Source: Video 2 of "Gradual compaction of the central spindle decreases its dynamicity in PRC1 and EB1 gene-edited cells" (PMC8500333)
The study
The authors used CRISPR/Cas9 to tag the microtubule proteins PRC1 and EB1 at their endogenous loci in diploid human hTERT-RPE1 cells, and film the mitotic spindle to measure where these proteins are and how dynamic they are at close-to-natural levels.

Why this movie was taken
It is part of the basic description of the doubly tagged line, with no drug or depletion during filming; cells were synchronised beforehand by thymidine block and release. Live spinning disk confocal imaging of a cell in mitosis. Four panels, left to right: DNA (blue, Hoechst 33342), mCherry-PRC1 (magenta; PRC1 crosslinks antiparallel microtubules), mGFP-EB1 (green; EB1 binds growing microtubule ends), and the merge. One frame every 5 s (12 per min), 91 frames; printed clock in min:s, 00:00 to 07:30. Scale bar 10 µm. The number of z planes for this movie is not clearly stated.

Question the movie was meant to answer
Where are EB1 and PRC1 relative to the chromosomes and to each other, and does either distribution change during mitosis?

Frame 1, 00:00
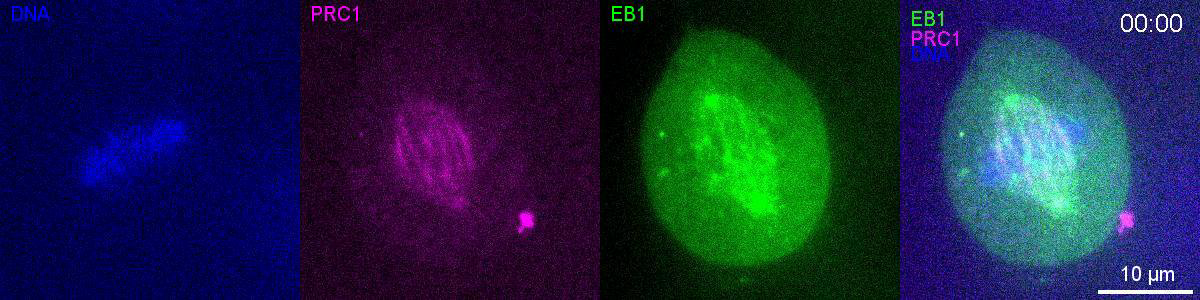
This human RPE1 cell has built a bipolar spindle and holds its chromosomes at the equator, in metaphase or just short of it: the DNA forms one undivided plate across the spindle. Microtubules grow largely outward from the two poles. Some end on kinetochores, others reach the cortex as asters, and others interdigitate with opposite-polarity microtubules at mid-spindle. EB1 binds the GTP-like cap of growing plus ends and exchanges within seconds, so its signal reports where polymer is being added. PRC1 dimers crosslink antiparallel microtubules. In other work, Cdk1 phosphorylation restrains PRC1 until anaphase, when dephosphorylation lets it bind KIF4A and organise the central spindle.

Here, PRC1 already decorates several roughly parallel fibres that run pole-to-pole through the plate and fade before the poles, probably the bridging bundles that link sister kinetochore fibres (PRC1 and EB3 were found in these in HeLa and PtK1 cells, PMC4728446). EB1 is more widespread, with a large cytosolic pool, signal along the spindle nearly twice that of the flanking cytosol, and strongest accumulation at both poles, where many young microtubules are likely growing. Two isolated EB1 spots lie outside the spindle; a single time point cannot tell growing astral tips from stationary bodies. The two proteins overlap on the inner fibres. EB1 concentrates at both poles, whereas PRC1 shows only a small, faint focus at one of them.

The movie tests whether these near-native distributions shift if the chromosomes separate.

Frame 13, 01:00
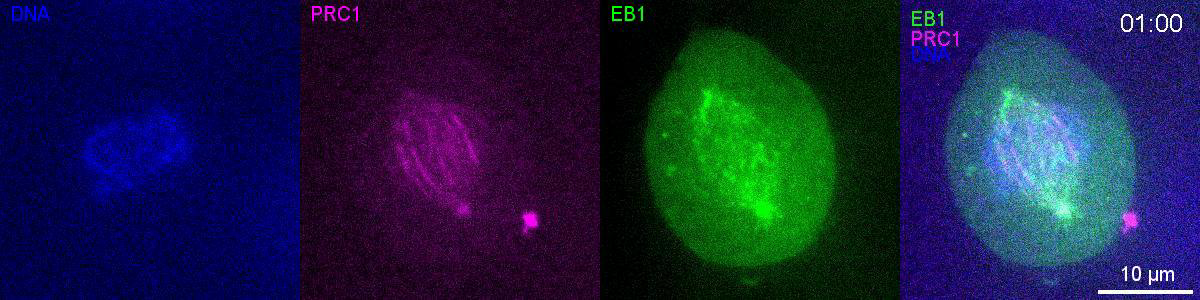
The cell enters anaphase. Sister chromatids held together by cohesin begin to part: the compact plate loosens from about 00:20-00:30 and by 01:00 has broadened roughly twofold into two facing bands with a dimmer gap, still close at their ends. Separase has presumably cut cohesin after APC/C activation, letting kinetochore fibres shorten and draw sisters poleward. The poles move apart only slightly, from about 12 to 13 µm, so most of the early separation is probably anaphase A.

PRC1 has not yet gathered at mid-spindle. It still marks long fibres that now span the opening gap, as expected if the same antiparallel bundles persist while Cdk1 activity falls. Its small focus at one EB1-rich pole persists and sharpens. EB1 stays strongest at the poles, with short astral streaks that change between frames, consistent with growing tips.

The two isolated EB1 spots outside the spindle move less than 1 µm in this minute, far too slowly for growing plus ends, so they are probably EB1-containing bodies rather than astral tips.

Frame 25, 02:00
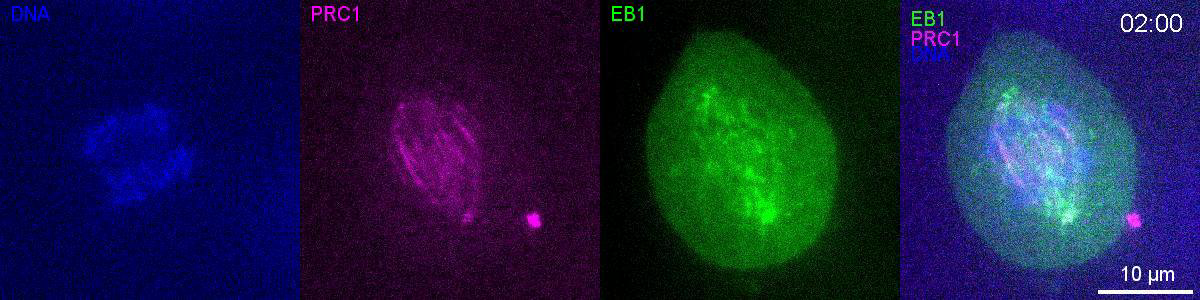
Chromosome segregation is well under way, and it now runs on two motions at once. The sister chromatid sets, still joined at their ends a minute ago, have moved apart steadily into two separate plates with a nearly DNA-free gap, at roughly 1 µm/min per set. The poles also move apart, by slightly more than 1 µm (about 13 to 14 µm), so spindle elongation (anaphase B) already supplies around half of the separation. The chromatids close on the poles by the remainder, as in anaphase A, probably as kinetochore microtubules depolymerise at their ends. In other RPE1 cells the spindle elongates at about 2.4 µm/min between 1 and 3 minutes after anaphase onset (PMC8098747), so this early overlap of the two motions is not unusual.

PRC1 still marks long fibres that cross the gap and continue past the chromatids toward the poles, with no equatorial band yet. Antiparallel bundles therefore span the separating sets before PRC1 is focused. Cdk1 substrates may not yet be dephosphorylated enough for KIF4A to concentrate PRC1 at overlaps, though timing alone cannot show this.

EB1 remains richest at the poles. Short streaks along the spindle edges and speckles between the chromatids rearrange between frames, so growth probably continues in non-kinetochore microtubules while kinetochore fibres shorten. The changing brightness inside the spindle shows no lasting EB1 redistribution.

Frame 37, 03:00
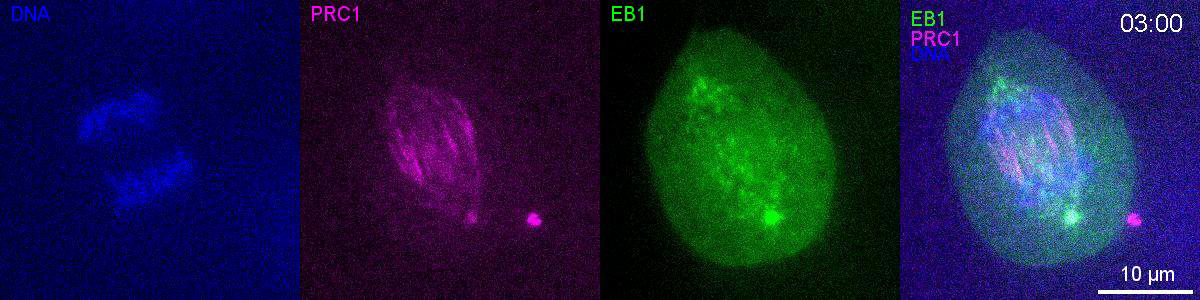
The spindle begins converting from a chromosome-pulling machine into a central spindle. The sister chromatid sets keep separating at a similar pace, their centres going from about 5.5 to 8 µm apart, and the gap is now clear along its whole width. The poles move apart by about 2 µm (14 to 16 µm), nearly as much as the sets do, so spindle elongation (anaphase B) now drives most of the separation and anaphase A contributes only a few tenths of a micrometre per set.

PRC1 is starting to redistribute. From about 02:20-02:30 its fibres between the chromatids become thicker and more distinct, while their poleward stretches fade. It marks several separate bundles rather than one narrow equatorial band. This fits falling Cdk1 phosphorylation favouring PRC1 binding to antiparallel overlaps, with KIF4A-dependent focusing still incomplete, though neither is seen here.

EB1 does not follow PRC1. It stays strongest at the poles, and changing speckles between the chromatids suggest that interpolar microtubules still grow there.

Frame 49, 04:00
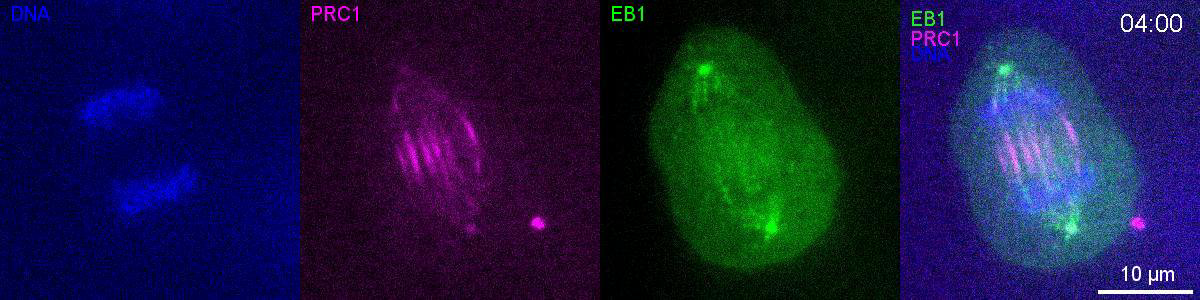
The spindle is now in full anaphase B: it lengthens as a whole and carries the chromatids with it. The poles move apart by about 2 µm and the sister sets separate by the same amount, from about 8 to 10 µm. Chromatid-to-pole distance barely shrinks, so anaphase A is essentially finished. Antiparallel sliding and cortical pulling on asters could both drive this elongation; the movie cannot separate them, but in other RPE1 cells removing KIF4A together with EG5 activity blocks elongation, which favours sliding (PMC8098747).

PRC1 continues to concentrate on midzone bundles. By 04:00 it marks several distinct, brighter segments about 3-4 µm long, centred between the chromatids, while fainter signal persists poleward. This fits PRC1 being confined to shrinking overlaps, probably through dephosphorylation and KIF4A recruitment. The bundles remain separate and are not yet a compact band.

EB1 stays brightest at the poles, with changing streaks running from them toward the chromatids, but it also fills the midzone as a broad haze with transient speckles, about 1.7 times the flanking cytosol and brighter than the zone occupied by chromatin. Midzone microtubules therefore probably keep growing, spread over a wider region than the PRC1 segments. No clear furrow has formed.

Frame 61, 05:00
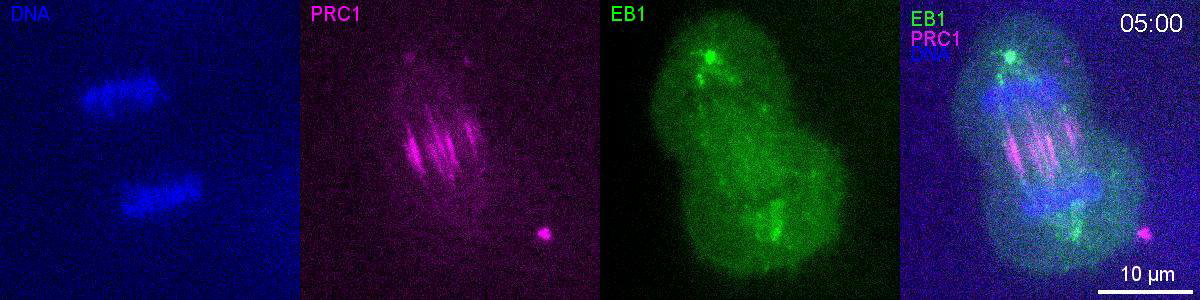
The cell starts cytokinesis while anaphase B continues. The cortex begins to indent on both sides by about 04:15-04:20, each notch is roughly 0.7-1 µm deep by 04:30, and by 05:00 the equator has narrowed from roughly 16 to 13 µm. An actomyosin ring is probably contracting there. The furrow lies in line with the PRC1 bundles, as expected if central-spindle centralspindlin and Ect2 activate RhoA at the nearby cortex, although asters can also position furrows and none of these factors is labelled.

PRC1 continues to clear from the poleward fibres, leaving bright midzone segments, still separate and only slightly closer together. Overlap bundling therefore precedes visible furrowing here, and compaction is incomplete. A faint PRC1 focus now also shows at the pole that lacked a clear one, so polar PRC1 is not confined to one side.

The sister sets move from about 10 to 11.5 µm apart and the poles separate by the same amount. Each set stays about 4 µm from its pole, so this is pure anaphase B.

EB1 remains brightest at the poles, with shifting streaks, and keeps its broad midzone haze and transient speckles, so microtubule growth probably continues in both places. The less compact signal at one pole at 05:00 may simply reflect focus.

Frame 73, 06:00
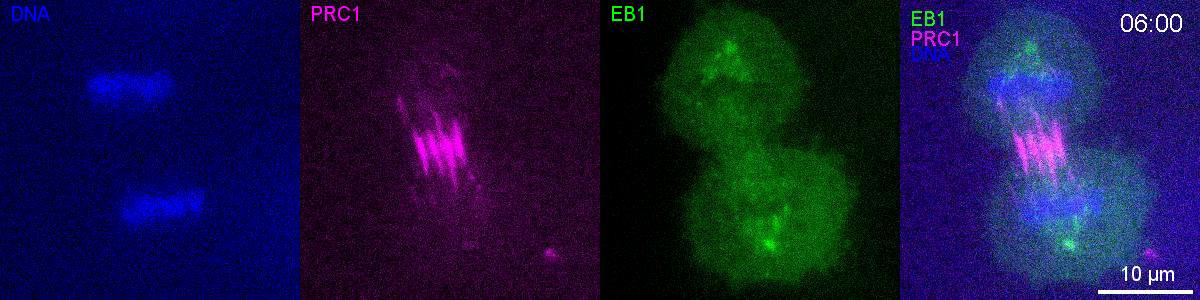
Cytokinesis is now the main event: the furrow narrows the equator from about 13 to 7-8 µm. The contractile ring is probably closing around the central spindle.

PRC1 bundles are drawn together as the neck narrows. Their array shrinks from about 7 to 5 µm across, while the individual segments brighten but stay distinct and change little in length. Compaction is therefore mainly sideways. The bundles converge while the cortex is still 1-3 µm away on each side, so the ring is unlikely to press on them directly at first; it may act through the cytoplasm or attached microtubules, and crosslinking between bundles could contribute (in PtK2 cells midzone bundles pass lateral force to one another, PMC13081819, a preprint). From 05:40, faint PRC1 fibres also reach toward the chromatid edges, so poleward clearance is incomplete, unless these fibres simply came into focus.

Anaphase B continues: the sister sets move from about 11.5 to 13 µm apart, with the poles separating by a similar or slightly smaller amount.

EB1 does not join PRC1 in a narrow midzone band; its broad haze between the chromatids weakens toward cytosolic level as the neck closes. At the poles it keeps changing branches toward the chromatids; one pole's focus dims, which could reflect focus, bleaching or less growth.

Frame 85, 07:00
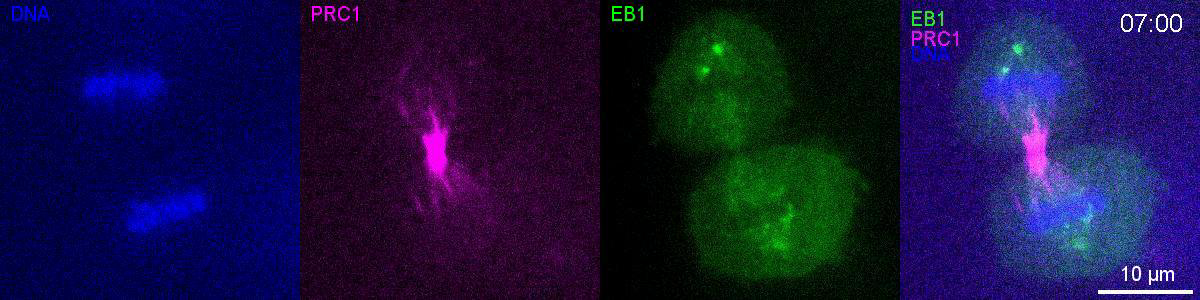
The contractile ring has nearly finished closing, and the central spindle becomes the core of an intercellular bridge. The neck narrows from about 7 µm to roughly 2 µm, fastest before 06:45.

The separate PRC1 bundles crowd together by 06:10 and can no longer be told apart by 06:20. Their array shrinks from about 5 to 2 µm across, nearly all of it by 06:45, but stays about 4-5 µm long. This supports lateral compaction during ingression, while the antiparallel overlaps remain. The PRC1 display is saturated here, so recruitment cannot be separated from crowding. Faint PRC1 fibres persist toward both sister sets throughout, making a momentary focus change an unlikely explanation for them.

Anaphase B slows: sister sets and poles each separate by only about 0.5-1 µm.

EB1 strands cross the neck around 06:15-06:35, so microtubules probably still grow through it. By 06:45-07:00 the neck, where PRC1 peaks, becomes the EB1-poorest part of the midzone, and EB1 lies on either side of it toward the chromatids, although the small volume of so thin a neck must lower its signal. One pole resolves into two EB1 foci only around 07:00, too briefly to call centriole separation.

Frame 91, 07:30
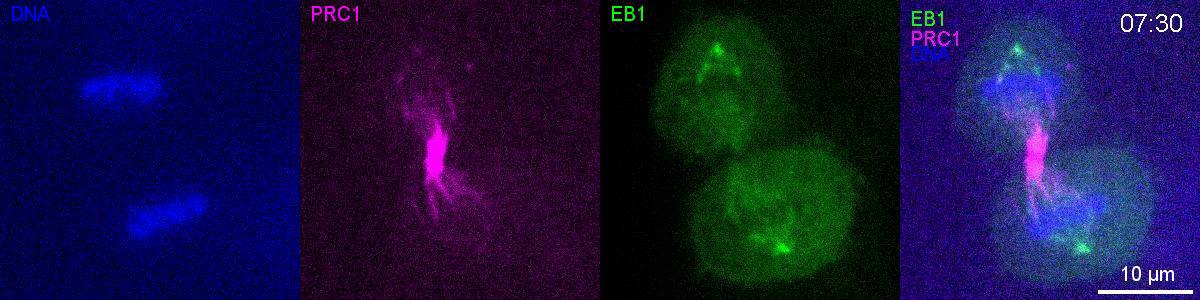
The cell has almost paused in telophase, with ingression just completed and two daughters joined by a bridge packed with microtubules. Its sister sets stay about 14 µm apart and the poles hardly move, so anaphase B has nearly stopped. Ingression has stalled too: the PRC1 core stays about 2 µm wide and 5 µm long, probably because the ring now meets the packed bundles. Both DNA plates remain compact, PRC1 has not yet condensed into the bulging midbody seen in later telophase cells of this line, and abscission is not seen, so this is early rather than late telophase.

PRC1 stays concentrated on the core, while fainter fibres fan toward both sister sets, more distinct on one side from 07:15. Some PRC1 therefore still binds beyond the main overlap.

EB1 remains brightest at the poles. It forms no band on the bridge, which stays EB1-poor, but lies on either side of it in the cytoplasm between bridge and DNA, where microtubules may still grow. The second EB1 focus becomes changing branches from the pole toward the DNA, so it was probably growing tips rather than a centriole.

Over the movie, PRC1 moves from long spindle fibres to the midzone, while EB1 stays richest at the poles and keeps a broad midzone signal until the furrow closes.

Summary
The spindle uses one microtubule array to separate sister chromatids, then remodels it to help divide the cell. From 00:00 to 00:20 the chromosomes form one plate, with EB1 strongest at both poles and PRC1 on long fibres crossing the plate. Sisters begin to part at 00:20-00:30. The first minute is mostly anaphase A, but the poles already move apart from about 01:00, and anaphase B drives most of the separation from 02:00 and essentially all of it after 04:00 (spindle about 12 µm long at the start, 22 µm at the end).

PRC1 concentrates on midzone bundles from about 02:20, with distinct segments by 04:00. This probably reflects falling Cdk1 phosphorylation and KIF4A recruitment, neither of which is labelled. The furrow appears on both sides at 04:15-04:30, in line with these bundles. Between 05:00 and 07:00 an actomyosin ring probably closes around them, and they become one core about 2 µm wide by 06:45. At 07:30 the sister sets are about 14 µm apart and elongation has nearly stopped. The daughters, in early telophase, remain joined by the bridge, with abscission not reached.

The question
The movie answers this clearly for PRC1 and partly for EB1. PRC1 lies on fibres between and beside chromosomes, not on chromatin. It shifts from long fibres (00:00, 02:00) to midzone segments (04:00, 06:00) and then the bridge (07:30), keeping faint poleward fibres.

EB1 stays richest at the poles and never forms a matching narrow midzone band. It is not purely polar, though: at 00:00 it marks the spindle interior and overlaps PRC1 fibres, and until about 05:15 the region between the chromatids stays about 1.7 times brighter than flanking cytosol, in a broad haze wider than the PRC1 segments. This signal falls only as the neck closes; strands still cross the neck at 06:15-06:35, and afterwards EB1 lies on either side of an EB1-poor bridge. Cytosolic EB1 signal drops by about half over the movie, probably mostly by bleaching, so only such ratios can be compared, and the brightest polar signal is clipped. One cell, filmed from metaphase, with PRC1 display saturated late, cannot establish amounts or variability.

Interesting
1. The PRC1 bundles crowd sideways (array about 8 to 2 µm across) while staying about 4-5 µm long. The ring may gather the overlaps without shortening them, but they start converging while the cortex is still 1-3 µm away on each side, so direct pressing cannot be the whole cause. Crosslinking between bundles is a real alternative: midzone bundles of PtK2 cells transmit lateral force to one another (PMC13081819, a preprint). Confidence in the ring is low to moderate. Blocking myosin II after anaphase onset, with a photostable inhibitor, should leave the bundles apart if the ring drives crowding.

2. A compact PRC1 body without obvious EB1 sits at the cell margin from 00:00, follows it as the cell changes shape, and is faint at 06:00 and gone at 07:30. It could be a midbody remnant from an earlier division, though an aggregate is possible. Its late loss is too abrupt for bleaching, so it probably leaves the focal plane. Confidence is low. CEP55 or MKLP1 staining, a membrane marker and z-stacks would test this.

3. A small PRC1 focus sits at one EB1-rich pole from 00:00, and a second appears at the other pole as its EB1 signal sharpens (matched by 04:20-04:40). The early asymmetry is therefore probably focus rather than a real difference between poles. EB1 bleed-through alone does not explain the foci, since early on both poles are bright in EB1 but only one in PRC1, and polar PRC1 foci also appear in cells of this study carrying mGFP-PRC1 without tagged EB1. What PRC1 does at poles is unknown. Z-stacks with a centriole marker, plus PRC1 depletion, would tell.

